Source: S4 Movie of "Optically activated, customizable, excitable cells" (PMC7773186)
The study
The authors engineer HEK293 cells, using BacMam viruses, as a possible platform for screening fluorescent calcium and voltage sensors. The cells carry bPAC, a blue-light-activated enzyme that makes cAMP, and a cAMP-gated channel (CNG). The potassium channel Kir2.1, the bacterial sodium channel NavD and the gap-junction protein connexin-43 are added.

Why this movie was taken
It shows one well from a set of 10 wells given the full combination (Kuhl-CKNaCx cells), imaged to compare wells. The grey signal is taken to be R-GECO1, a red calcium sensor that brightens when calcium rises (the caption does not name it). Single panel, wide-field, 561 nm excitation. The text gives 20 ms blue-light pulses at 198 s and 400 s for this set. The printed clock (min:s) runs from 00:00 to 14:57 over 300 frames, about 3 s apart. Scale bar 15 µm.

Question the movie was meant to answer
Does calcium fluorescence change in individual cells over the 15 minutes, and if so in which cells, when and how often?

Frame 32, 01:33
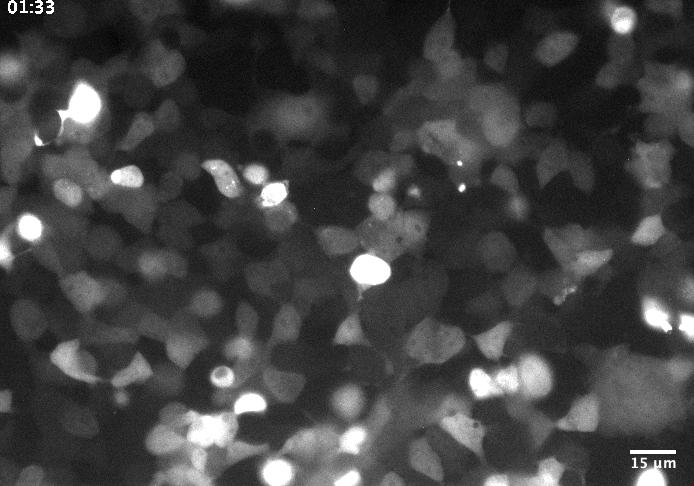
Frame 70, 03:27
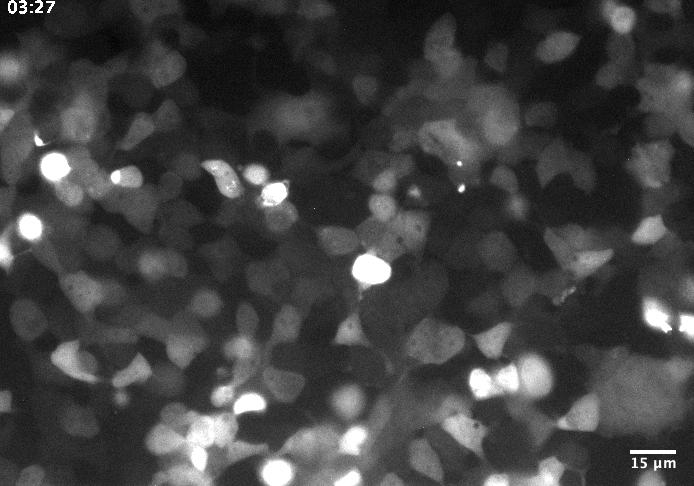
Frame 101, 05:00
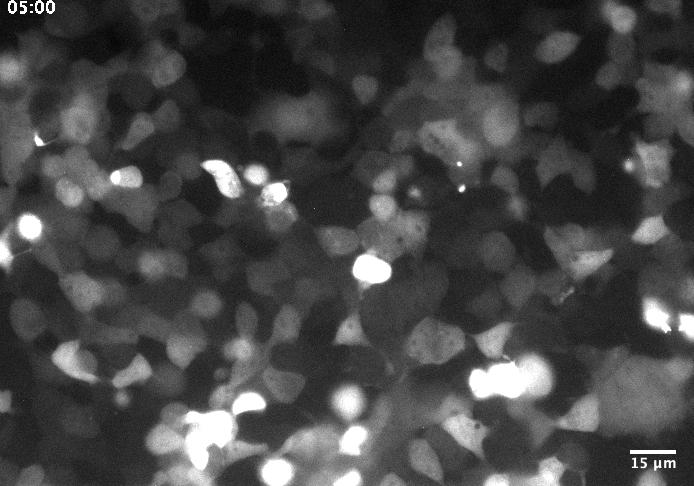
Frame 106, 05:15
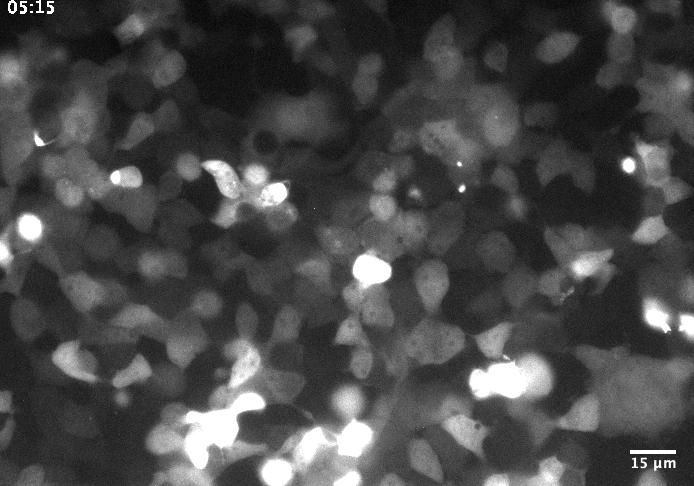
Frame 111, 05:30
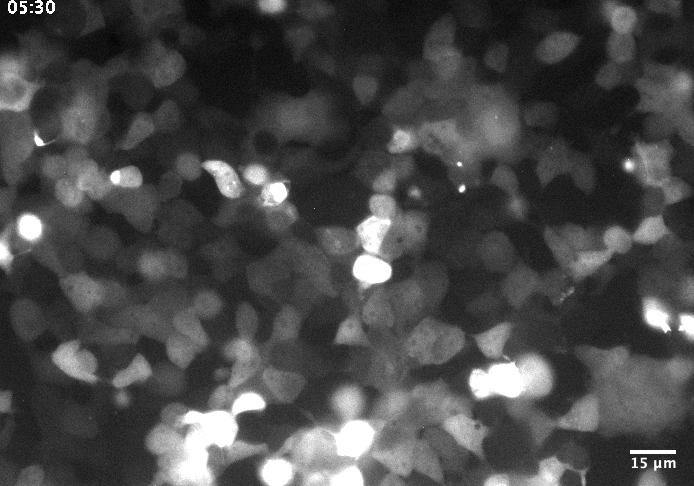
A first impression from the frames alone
A vacuole-like round cell collapses before any flash, and nearby cells then load calcium. From 00:00 to 02:57 this is a bright ring around a dark body, and it is dimmer by about 02:30. Between the sheets at 02:57 and 03:24 the ring vanishes, leaving a lower blob and a small dot. It never re-forms at that place. The notes do not mention it. Afterwards the lower-central cell (roughly 40 µm away) rises from 03:42, and the adjacent lower-left cluster rises by about 04:12. Inference: the cell or its large vacuole ruptured, or the cell detached. Lysed cells release ATP, and HEK293 cells generally respond to ATP with calcium release, so one dying cell could seed some of the 'spontaneous' firing. Two later events nearby could still be coincidence.

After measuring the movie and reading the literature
A round cell probably bursts; no proven wider effect
One round, ring-shaped cell flashed and then permanently lost its fluorescence over about 20 seconds, probably by bursting, and a cell touching it brightened as it emptied, but nothing shows that it set off the later calcium flashes further away.

What could not be tested comes first: there is no death dye, second colour or blocker, so rupture, and anything it triggered, is inferred from one cell.

The first reader saw a hollow round cell vanish. Step by step, it does, but it flashes first. It dims for three minutes, brightens at 03:00, and from the next frame fades exponentially (tau about 9 s) inside an outline that stays put, leaving a speck. There is no drift or frame jump. A second ring cell also fades but stays visible as a disc.

A haze a few grey levels deep surrounds the fading ring. It reaches half height about 6 frames later at 50 µm than at 12 µm, its integral levels off, and beyond 14 µm it is equal over dark gaps and cells. Escaping sensor would do this. The support is moderate: one control flash gave a synchronous halo, but a second, weak one also lagged, and among 109 random places the extremes match the ring's haze in size. One of 12 losses screened in this movie, and none of 32 in two coarser ones, had a graded haze of this strength. I put rupture at about 65%.

A dim body touching the ring brightens as the ring empties, from the contact side, then fades over minutes. It could be calcium entering the neighbour, or the ring draining into it by bleb retraction or fusion; the near-constant sum of the two favours draining, the fade and the haze favour calcium. It stays open.

The claim that the burst seeded later firing is not supported. The lower-central cell and the cluster do rise, about 42 and 66 s after the flash. Onset correlates with distance, and no other event used as an origin gave so strong a correlation; but one random place in ten does in the same window, which is the fairer comparison with so few events. The event rate does not rise, cells 10-14 µm away fired after one about 40 µm away, and one cluster cell was already flickering. Coincidence is sufficient.

The passages and two figures read in the paper do not report it; S11 Fig and S1 Table were not opened. Calcium entry before membrane failure and single-cell lytic bursts are established. This is most likely an ordinary cell death. Its one practical point, an inference, is that a peak counter could score a dying cell's last flash as activity.

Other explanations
1) Bleb retraction into, or fusion with, the touching body (about 20%). For: r=-0.995 mirror curves; filling from the contact side; ring+blob+strip sum 134,196 at frame 60 and 134,127 at frame 70. Against: the haze; the neighbour fades back to near its old level; the ring ends dimmer than the neighbour.
2) Detachment or defocus (about 8%). Against: outline stays in place and fairly sharp, neighbours steady. 
3) Ordinary calcium decline (about 7%). Against: the outline itself is lost, while the top ring cell stays visible as a disc (1 comparison).
4) Haze is scatter. For: scatter is present (0.05-0.08 grey per ring unit), and one control lagged. Against: the brighter control did not lag.
5) Haze is calcium in surrounding cells. Against: additive beyond 14 µm; but the nearest bin (10-14 µm) does rise with cell brightness (slope 0.038).
6) ATP seeding. FOR: onset against distance rho 0.71 (n=14, p=0.0045; includes the ring itself), 0.62 after merging (n=10); 0 of 173 other events used as origins gave as high a rho; 3 of 12 onset groups in frames 67-100 lay within 30 µm, against 1 of 26 in frames 10-60 (2 of 10 after merging; 7.5% of other origins match). AGAINST: 10% of random places in the same window give as high a rho, and 22% as many events within 45 µm; those 173 windows mostly hold more events, which narrows their spread; rate does not rise (8.5/min before, 7.1/min after); cells 10-14 µm away (frame 83) rose after one about 36-42 µm away (frame 75); the small cluster cell was flickering already; ATP should be faster (inference).

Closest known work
Nearest opened: PMC8307140 (passages), lytic ATP release. Same: single cells lyse at scattered points and leak soluble content. Differs: A549 and red cells under hypo-osmotic or other stress, ATP imaged and propidium iodide used. PMC10987646 (passages): in ferroptosis calcium influx comes before loss of membrane integrity and release of cytosolic protein. Same order; differs in trigger and cells. Left as new: at most that it occurs, once, in a sensor-screening culture. Seen only in search results: PMC2857883 and PMC5640625 (injury or mechanical calcium waves by ATP, gap junction near and ATP far), PMC11023258, PMC12190224, PMC4580325 (HEK293 respond to ATP).

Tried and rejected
Content transfer, from the conserved ring+blob+strip sum: ranked second after the haze, not excluded. Haze as scatter: 1 of 2 completed control flashes speaks against it, 1 does not settle it; a check stopped at an error before the remaining controls, its diffusion fit and the blob front (fit and front run). Haze amplitude against 109 random places: not an outlier beyond their maximum. Onset against distance: significant alone, not against random places in the same window. The first cross-movie scan returned nothing and was replaced; a check failed and was rerun.

